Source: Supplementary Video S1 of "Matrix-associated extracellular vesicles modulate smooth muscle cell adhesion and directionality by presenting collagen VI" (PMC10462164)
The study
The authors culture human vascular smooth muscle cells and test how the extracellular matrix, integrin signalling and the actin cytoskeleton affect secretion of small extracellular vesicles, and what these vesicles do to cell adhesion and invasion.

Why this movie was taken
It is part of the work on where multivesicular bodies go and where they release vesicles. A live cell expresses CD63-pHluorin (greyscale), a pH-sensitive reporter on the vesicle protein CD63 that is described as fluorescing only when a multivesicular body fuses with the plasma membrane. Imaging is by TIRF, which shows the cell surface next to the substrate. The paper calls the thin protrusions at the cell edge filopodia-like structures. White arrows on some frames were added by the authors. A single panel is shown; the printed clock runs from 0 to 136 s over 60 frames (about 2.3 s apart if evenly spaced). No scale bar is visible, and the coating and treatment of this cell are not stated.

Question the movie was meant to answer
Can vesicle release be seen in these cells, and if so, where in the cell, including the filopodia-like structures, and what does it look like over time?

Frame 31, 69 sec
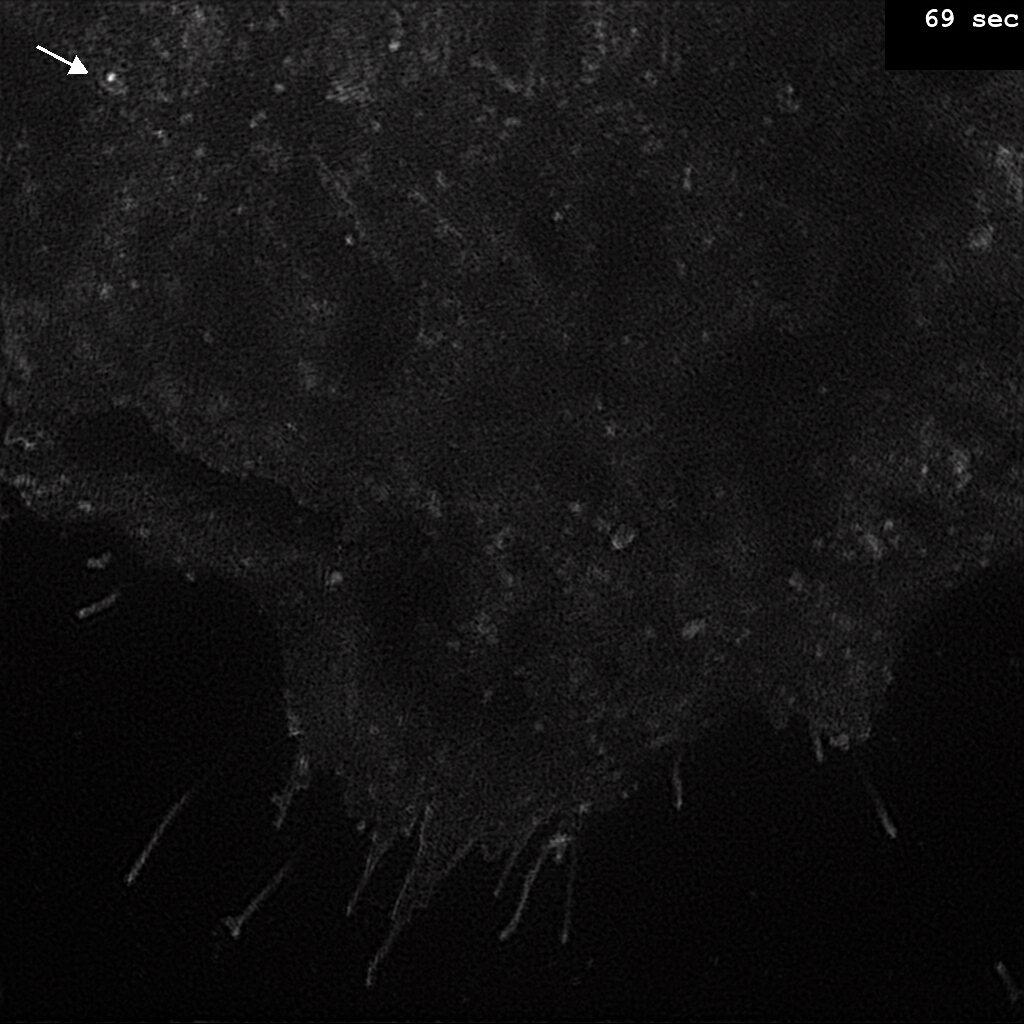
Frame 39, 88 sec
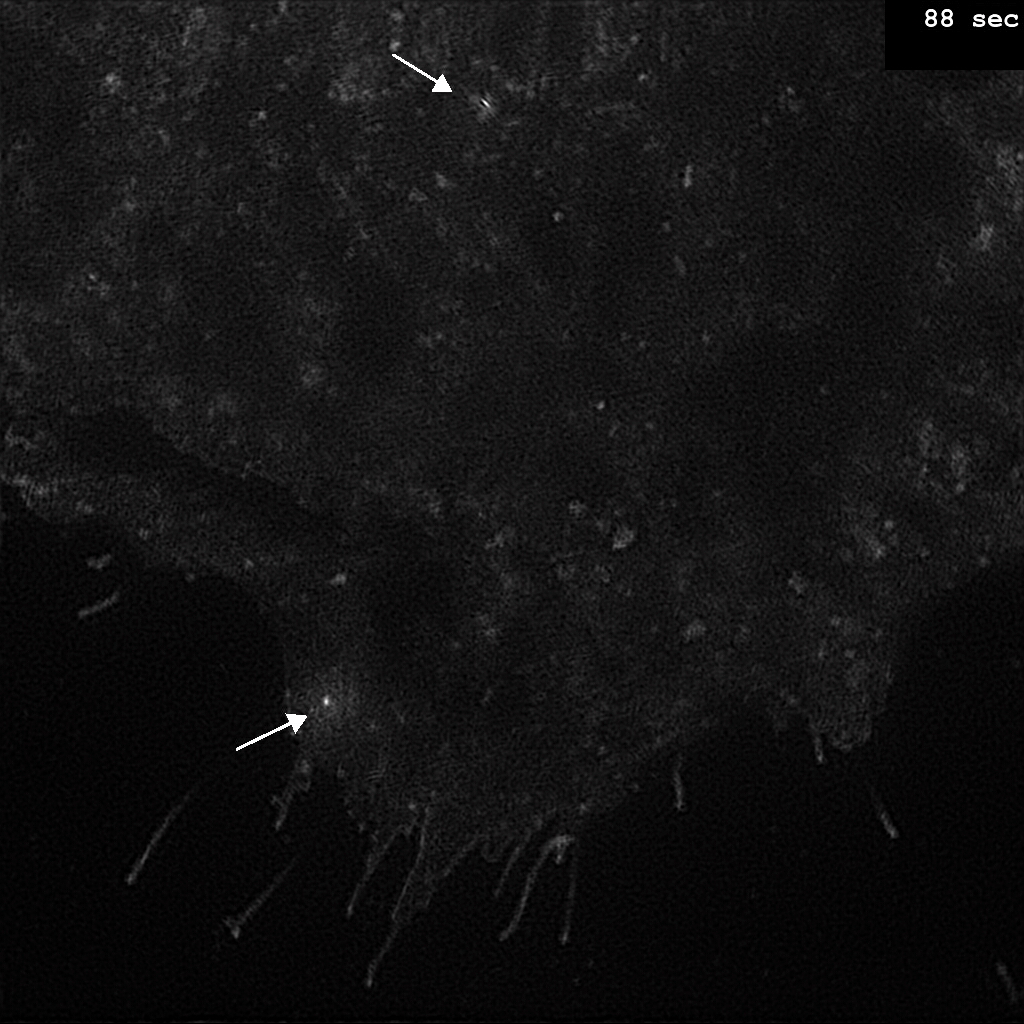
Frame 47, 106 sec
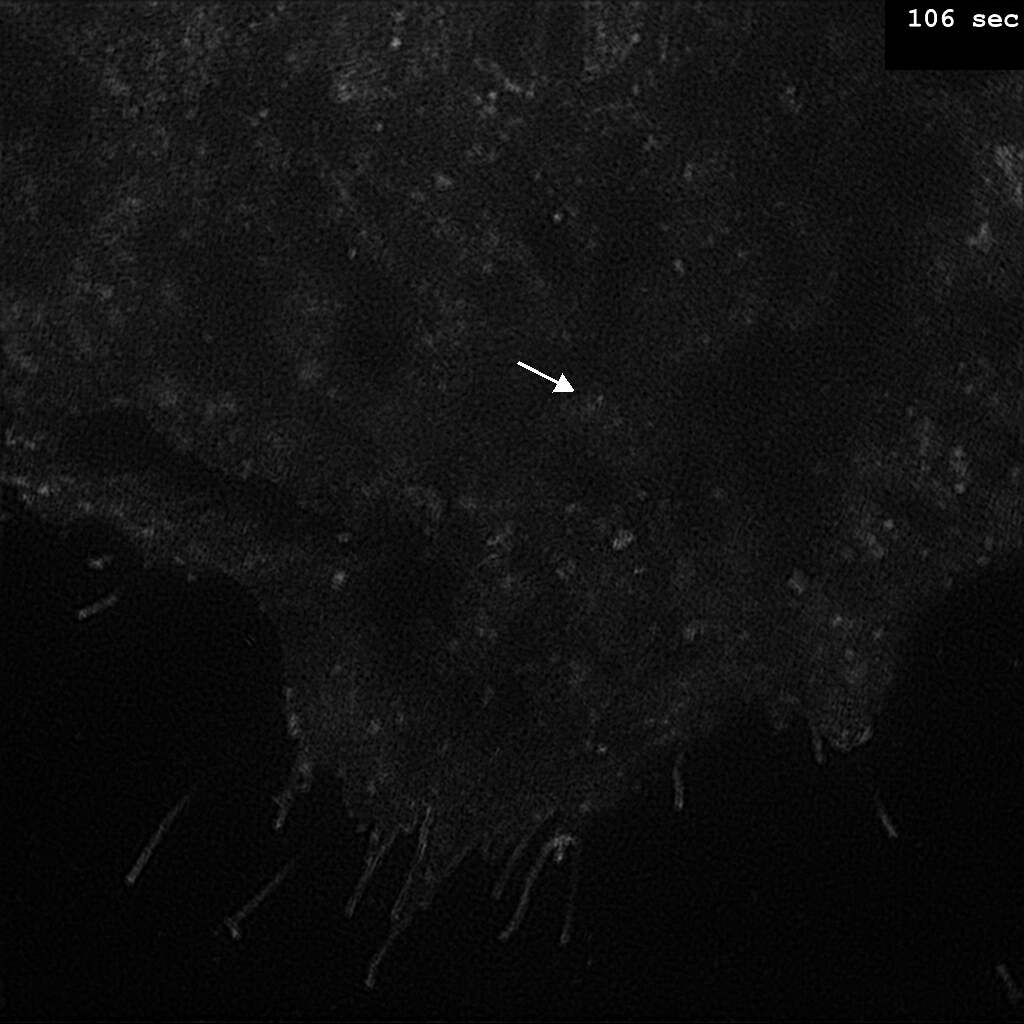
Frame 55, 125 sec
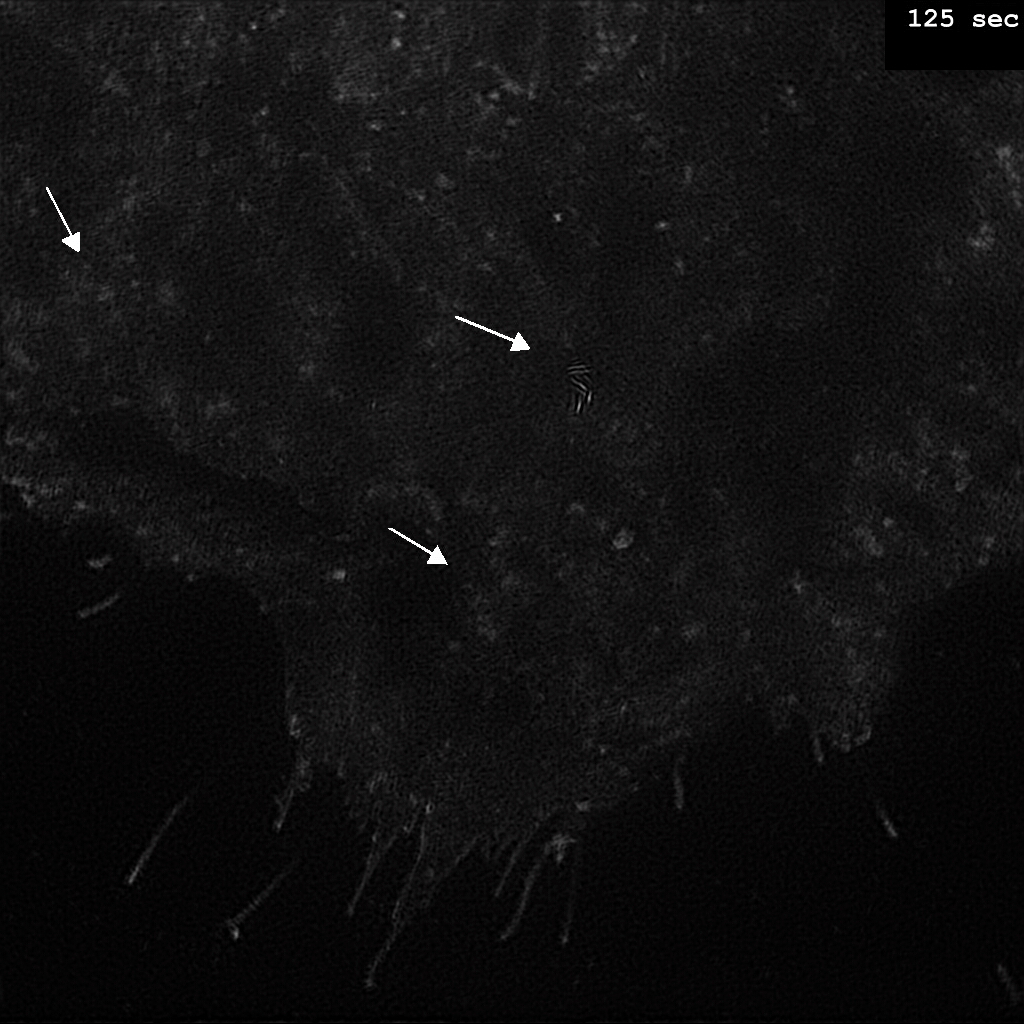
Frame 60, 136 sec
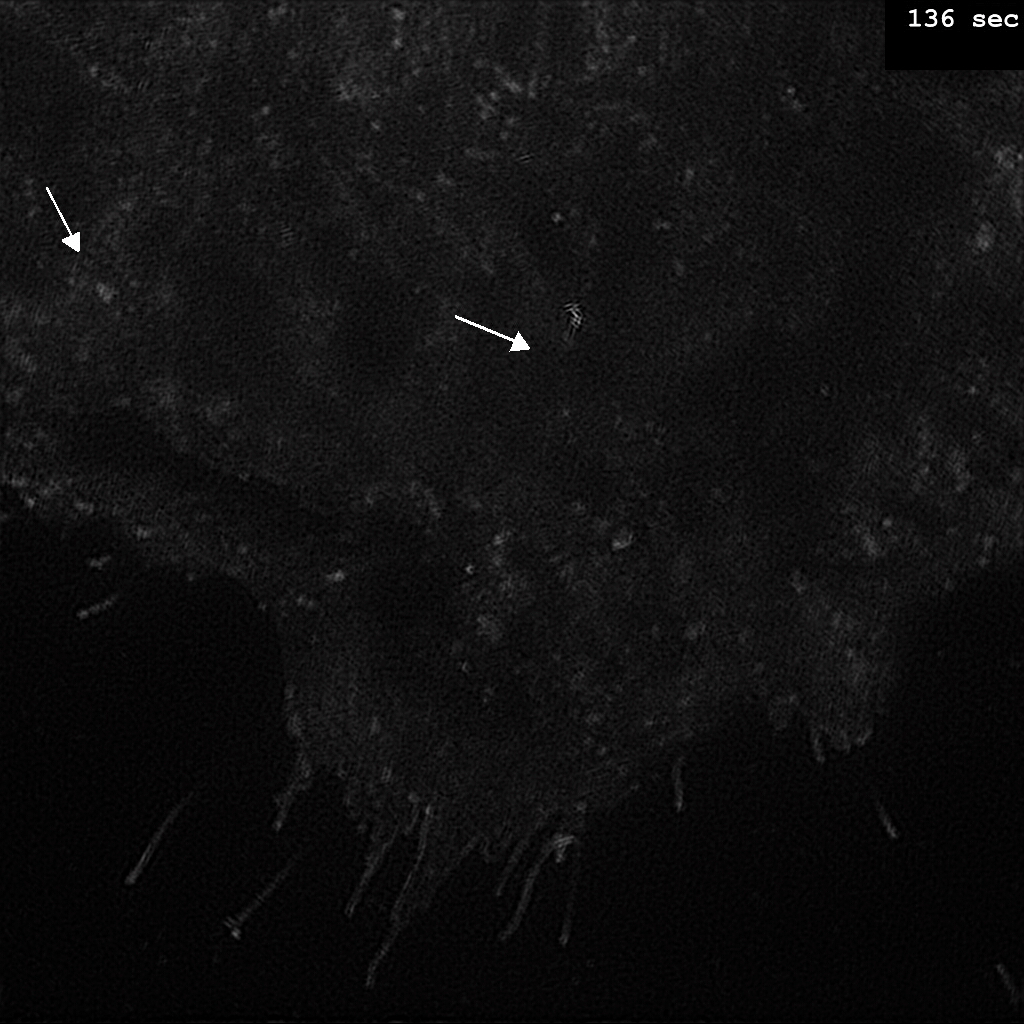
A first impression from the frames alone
A mobile CD63-bright structure emerges almost exactly where a probable fusion occurred about 16 s earlier, then moves inward in jumps. Seen: the compact spot flared at 104 s, became haze at 106 s and faded. A striped signal then appeared within a few pixels of that site at 120 s. It stayed striped in several orientations through 136 s while moving away from the lower margin, with pauses, and left no haze behind. Known: after incomplete (kiss-and-run or cavicapture) fusion, a compartment can be retrieved and stay visible to pHluorin until it reacidifies. Inference: this could be a resealed, still-neutral multivesicular body carried inward, i.e. the retrieval half of a release cycle. Other options are a non-acidic CD63 carrier arriving by chance, or a released vesicle cluster drifting beneath the cell. Against direct continuity, the site was nearly dark from about 111 to 115 s.

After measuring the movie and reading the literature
Moving bright spot not traced to earlier flash
In one cell, one bright CD63 structure moves about 80 pixels late in the movie, but a separate unmarked light source appears nearby two seconds before it, so it cannot be said to have come from the flash at 104 s.

The tests that would settle this finding could not be run: raw exposures, an acid wash, lumen pH and many cells. What follows rests on one moving structure in one cell.

Multivesicular bodies carrying CD63-pHluorin light up when they open to the outside. The first reader proposed that one flashed at 104 s, resealed while still neutral, and was carried inward from 120 s. The pixels keep the motion but not the link.

The 104 s event is an ordinary burst. A fixed spot brightened slowly for about 50 s, peaked in frame 46, became haze in frame 47 and was at background in frame 48. Frames 49-51 show nothing above detection there.

The moving structure is real. Stripe-suppressed images show a source in 8 of 8 frames, 53-60, travelling 82 px net over a 122 px path in uneven steps. Its stripes are not anatomy: the spectrum has the six petals of structured illumination, stripes lie on three axes, and a simulated source that moves or is present for one angle only makes similar patterns.

What fails is the origin. One frame before the supposed emergence, another source lights up at (612,460), 59 px from the old flash and without an author arrow. Haze surrounds the region in frames 54-55, above both far controls at 24-48 px; frames 53 and 56 are marginal, and inner control rings are noisy. So 'no haze' is wrong at onset. The moving source is not weaker than the flash, though apertures differ, which does not suit a remnant of a body whose signal had dispersed.

Several measurements count against me. The structure first shows 11 px from the old flash; random placement comes that close in 0.5% of cases across the cell and about 4% within this busy zone. The step from the 118 s source would be 70 px, larger than any later one, and frame 53 is dimmer than frame 52. A body hidden from TIRF for three frames is not excluded.

I favour an independent neutral CD63 structure, internal or a drifting released vesicle. Incomplete fusion at 118 s followed by transport remains possible at about one in ten. That the light sources are there is seen; that any is fusion, retrieval or transport is inferred.

Bright CD63-pHluorin compartments that persist for minutes before acidifying are known (PMC7190671). The source paper reports bursts only; Fig. S2C, its one figure of this experiment, is a 90 s still. The three other movies lack this reporter.

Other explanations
1. Resealed body from the 104 s fusion carried inward (first reader), about 8%. For: 11 px proximity. Against: signal became haze, 3 dark frames, another source elsewhere first, and later signal not weaker than the flash. Survives only if the body left the TIRF field and returned.
2. Incomplete fusion at 118-122 s with the remaining neutral body moving away, about 13%. For: haze in frames 54-55 with a spot that then leaves. Against: flash and carrier may be two objects; the 70 px first step; 2.3 s sampling; n = 1.
3. Already-neutral endosome or carrier arriving by chance, about 45%. For: not all CD63-pHluorin is acidic (70-90% is), and taken-up exosomes stay visible for minutes. Against: it does not itself explain the frame 54-55 haze.
4. Released vesicle cluster or large vesicle drifting under the cell, about 29% (of which about 10% from the 104 s flash itself). For: non-monotonic path with pauses. Against: 85% of deposits are reported immotile.
5. Reconstruction artefact with no object, about 3%. Against: stripe-suppressed images show a source in 8 of 8 frames.
The remaining 2% is anything else.

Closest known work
Nearest: PMC7190671 (opened passages): pHluorin-CD63; endocytosed exosome deposits stay bright, with a median of 7 min to acidification; 85% of deposits immotile. Same: bright neutral CD63 compartments. Differs: uptake of deposits, not a body leaving a flash site. Left as new: only a possible moving body next to a flash, seen once and not linked to it.
PMC5839777 (opened passages): bursts confirmed as MVB fusion by CLEM; mean duration 106.55 s; 70-90% of reporter acidic. No retrieved carrier in the passages read.
PMC6080937 (opened passages): CD63-pHluorin MVBs stay fused over 10 min; kiss-and-run mentioned only for Rab11 endosomes with MVBs.
PMC11621023 (opened passages): motion during multi-shot SIM gives artefacts, the same cause as the stripes.
PMC11805505 (abstract only): multivesicular EVs released en bloc; bears on rival 4.

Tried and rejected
- Raw photometry of striped patches gave impossible negative sums near overlay arrows; replaced by low-pass and masked rings.
- Some low-pass maxima were the arrows themselves and were ignored.
- Ordering the three stripe angles into a sub-frame track gave no steady motion and the acquisition order is unknown; within-frame speed is not claimed.
- No scale bar is visible, so pixels are used; about 30 nm/px would be a guess.
- A simulated brightness change within one angle gave almost no stripes, against reading the frame-46 and frame-52 stripes simply as modest flashes; a sharper onset or movement is needed.
- The chance estimate uses a hand-picked list of 9 sites and one post hoc case.
- My first draft said far controls stay mostly within 0.5; that is true only outside the inner rings, and is corrected here.

